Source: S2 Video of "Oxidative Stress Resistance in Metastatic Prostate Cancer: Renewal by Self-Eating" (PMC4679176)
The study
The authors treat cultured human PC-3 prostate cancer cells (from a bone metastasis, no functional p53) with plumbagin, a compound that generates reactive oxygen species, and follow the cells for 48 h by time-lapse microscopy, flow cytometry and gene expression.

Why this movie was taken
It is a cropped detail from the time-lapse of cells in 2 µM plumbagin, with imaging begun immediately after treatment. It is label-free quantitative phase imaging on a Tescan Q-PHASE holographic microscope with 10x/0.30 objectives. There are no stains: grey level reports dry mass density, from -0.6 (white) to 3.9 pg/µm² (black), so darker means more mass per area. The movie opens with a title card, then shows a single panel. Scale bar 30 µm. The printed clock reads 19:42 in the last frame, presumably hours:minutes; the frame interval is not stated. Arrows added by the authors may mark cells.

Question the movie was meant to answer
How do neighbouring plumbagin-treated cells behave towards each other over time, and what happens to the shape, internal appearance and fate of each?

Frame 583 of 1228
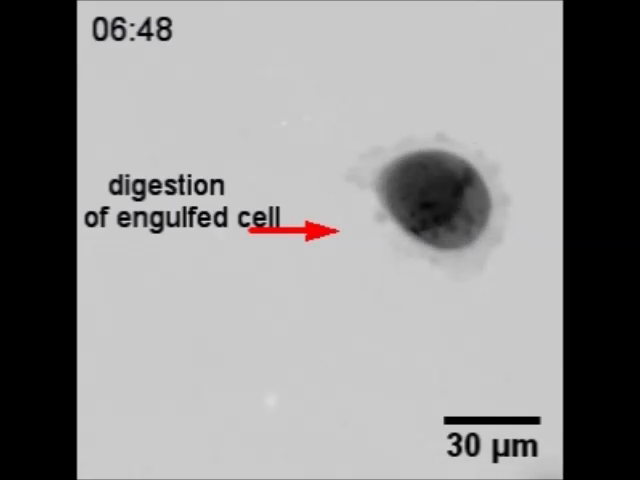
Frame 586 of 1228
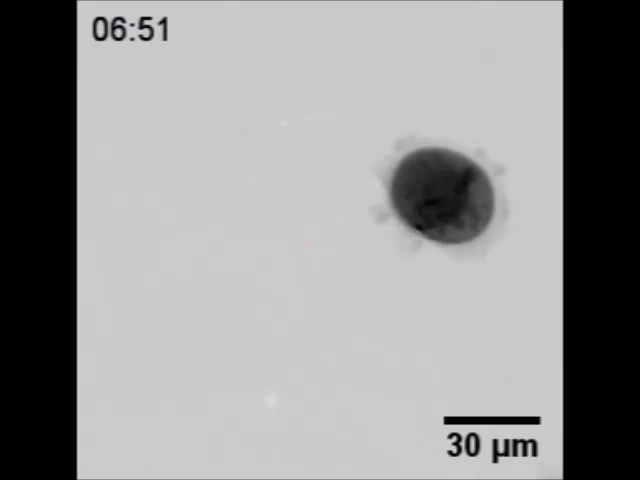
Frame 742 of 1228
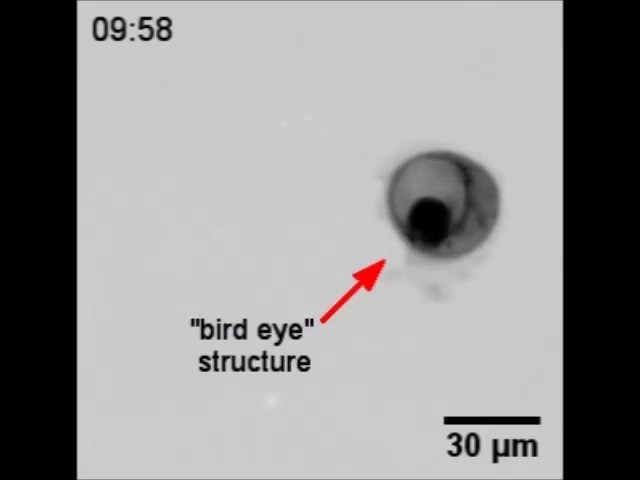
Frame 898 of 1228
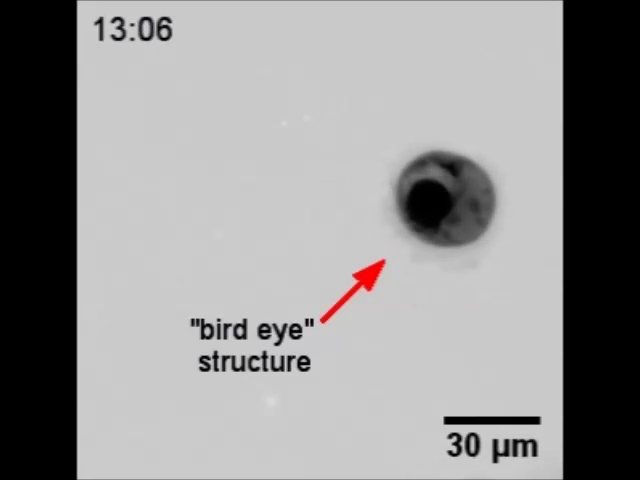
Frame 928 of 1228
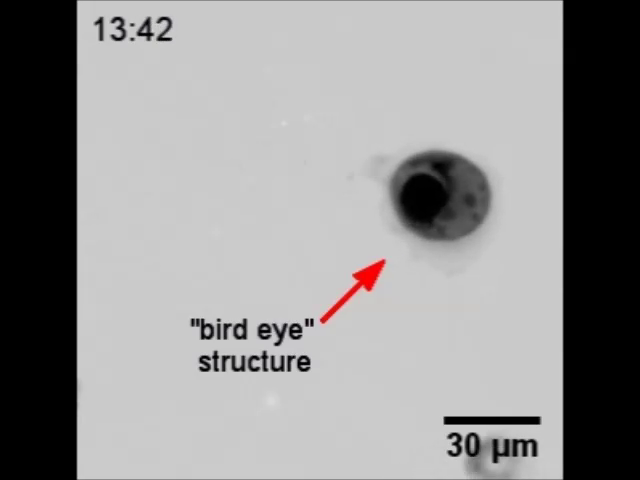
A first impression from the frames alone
The 'cell-in-cell' may be a tightly compacted doublet of two cells sharing one outline, with the partner half dying in place. Seen: from 06:22 the joined body is split by a nearly straight dark line into a dense half and a paler spotted half. The line is still straight beside the inflated fluid compartment (10:34-11:57). A straight edge also separates the near-black region from the spotted zone late on (17:51-19:24). The compartment reaches almost to the outer outline on its own side, behind only a thin rim. Established: two adherent cells compacted against each other, or two soap-film-like compartments at similar pressure, share a flat interface, whereas a pressurised vacuole inside a softer host tends to bulge into it. Inference: the thin outer rim could be the partner's own cortex, the fluid space its hydropic cytoplasm and the black sphere its condensed nucleus or body. Then neither engulfment nor fusion would be needed. The notes favour engulfment, and a stiff host nucleus could also flatten a vacuole, so this is a competing reading.

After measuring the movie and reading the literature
Flat wall is real; engulfment still fits best
In this one pair of cancer cells a nearly flat wall does divide the joined body, but shortly before it appears the partner looks like a round body ringed by paler cytoplasm, so a swallowed cell pressing on its host's nucleus is more likely than two cells squashed side by side, although no test of enclosure was possible.

Enclosure is untested: it needs a membrane dye with z-sections, and this label-free movie shows one pair in projection. What follows is a judgement about that pair only.

The first reader saw a nearly straight wall dividing the joined cells and asked whether this is a compacted doublet with one half dying in place. The wall is there. At 541-640 its sagitta is within about 4% of its chord, and beside the fluid space it bulges typically 4-10% towards the spotted side (a semicircle would be 50%). Late on it is 9-14%. The lumen also looks round at 739-742 and in the paper's Fig 3B.

Flatness does not choose between the readings. Two adhering cells share a flat face; a vacuole pressed on a large nucleus would too, and the spotted zone, with its lasting nucleolus-like spots, looks like the host nucleus (inference).

Two features lean towards engulfment. At 517-532, shortly before the bisected stage, the partner looks like a round dense body with a paler band on every side. Measured, the partner-side band is clear in one of three profiled frames: at 532 density is 1.4-1.6 pg/um2 about 4 um in and exceeds 2 deeper. And faint material keeps protruding beside the partner-side rim in 58 of 58 frames, over about 3.4 h after the partner has condensed, which a dying cell's own cortex would hardly do.

Several results go the other way or decide nothing. The band is thin at 517-523 and not evident at 625. At 541-580 the wall is flat to slightly concave, as equal-pressure neighbours would give. Protrusions are larger below than on the partner side, and could be host lamella under a side-by-side partner. Rim density matches the host edge and the sphere shifts about 12 um relative to the body, but both readings allow this.

I put engulfment with a flattened host nucleus at about 0.8, incomplete wrapping at 0.10, a doublet at 0.08 and artefact at 0.02.

None of four other movies shows the same partition in sampled frames. The source paper already reports gradual engulfment, a semilunar host nucleus and the bird eye, at 0.8% frequency. Garanina 2017 describes a similar sequence in adherent cells, with enclosure shown by electron microscopy; hepatocarcinoma work agrees. I did not open Figs 1, 2, 5 and 6. What remains new is small: the measured wall, and the point that it cannot by itself separate the two readings.

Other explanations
1) Compacted doublet, partner dying in place with its own cortex as rim (about 0.08). For: flat or slightly concave interface at 541-640, smooth common outline, dense half reaching close to the outer rim at 625. Against: all-round pale band at 517-532; material protruding beside the rim for hours after condensation, unlikely for a dying cell's cortex but possible for host lamella underneath. Flatness does not discriminate. Untested: membrane continuity.
2) Incomplete wrapping, host cup with an open pore (about 0.10). For: projection data only; partial structures are known in adherent entosis. Against: the fluid space persists for about 3 h without a visible leak. Untested: sealing.
3) Fluid space is swollen partner cytoplasm and the sphere its nucleus, inside the host. This is a question of which membrane bounds the lumen, compatible with the best explanation; label-free phase cannot tell. The caption ('target cell vacualisation') leans this way.
4) Imaging artefact (about 0.02). Saturation hides detail in the black body, but wall and rim lie within the grey range and persist for hours.

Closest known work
Nearest: PMC4679176 (opened at passages), the same event, reported as cannibalism with semilunar nucleus and bird eye. Left as new: only the interface measurement and the explicit weighing of a doublet.
Nearest independent: PMC5624876, Garanina 2017 (opened at passages): adherent A431 and MCF7 entosis; rounded inner cell in a large vacuole, crescent host nucleus at the periphery, inner cell shrinks and condenses, vacuole reduced at stage V; enclosure by correlative light and scanning EM. Differs: cell line, no plumbagin, no phase imaging.
PMC10787830 (opened at passages): hepatocarcinoma, crescent nucleus pushed aside, inner cell denser, internalisation by CLEM; different trigger.
PMC5505699 (opened at passages): entosis between adherent cells, with partially and completely formed structures; driven by mitosis.
PMC7822940 (opened at passages): introduction cites PIKfyve-dependent vacuole shrinkage.
PMC10907354 (opened at passages): review; crescent nucleus and bird's-eye terminology.
None of the passages I read uses a flat partition as evidence for a doublet.

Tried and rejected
Contour-based lumen curvature and the vacuole part of a check were rejected: fits included the lumen/sphere corner and gave spurious values (0.4-0.5); a check produced no points and crashed. A check, checked by overlay, replaced them; corner points still pull some fits at 844-862. A check failed on a missing frame. Total mass cannot separate doublet from engulfment and is limited by saturation. Flatness, rim density and sphere motion were dropped as discriminators because both readings allow them. The protrusion area includes the out-of-focus skirt and compression haze, and is highest below, not on the partner side; only its persistence there is used. Sphere shift was not corrected for rotation.

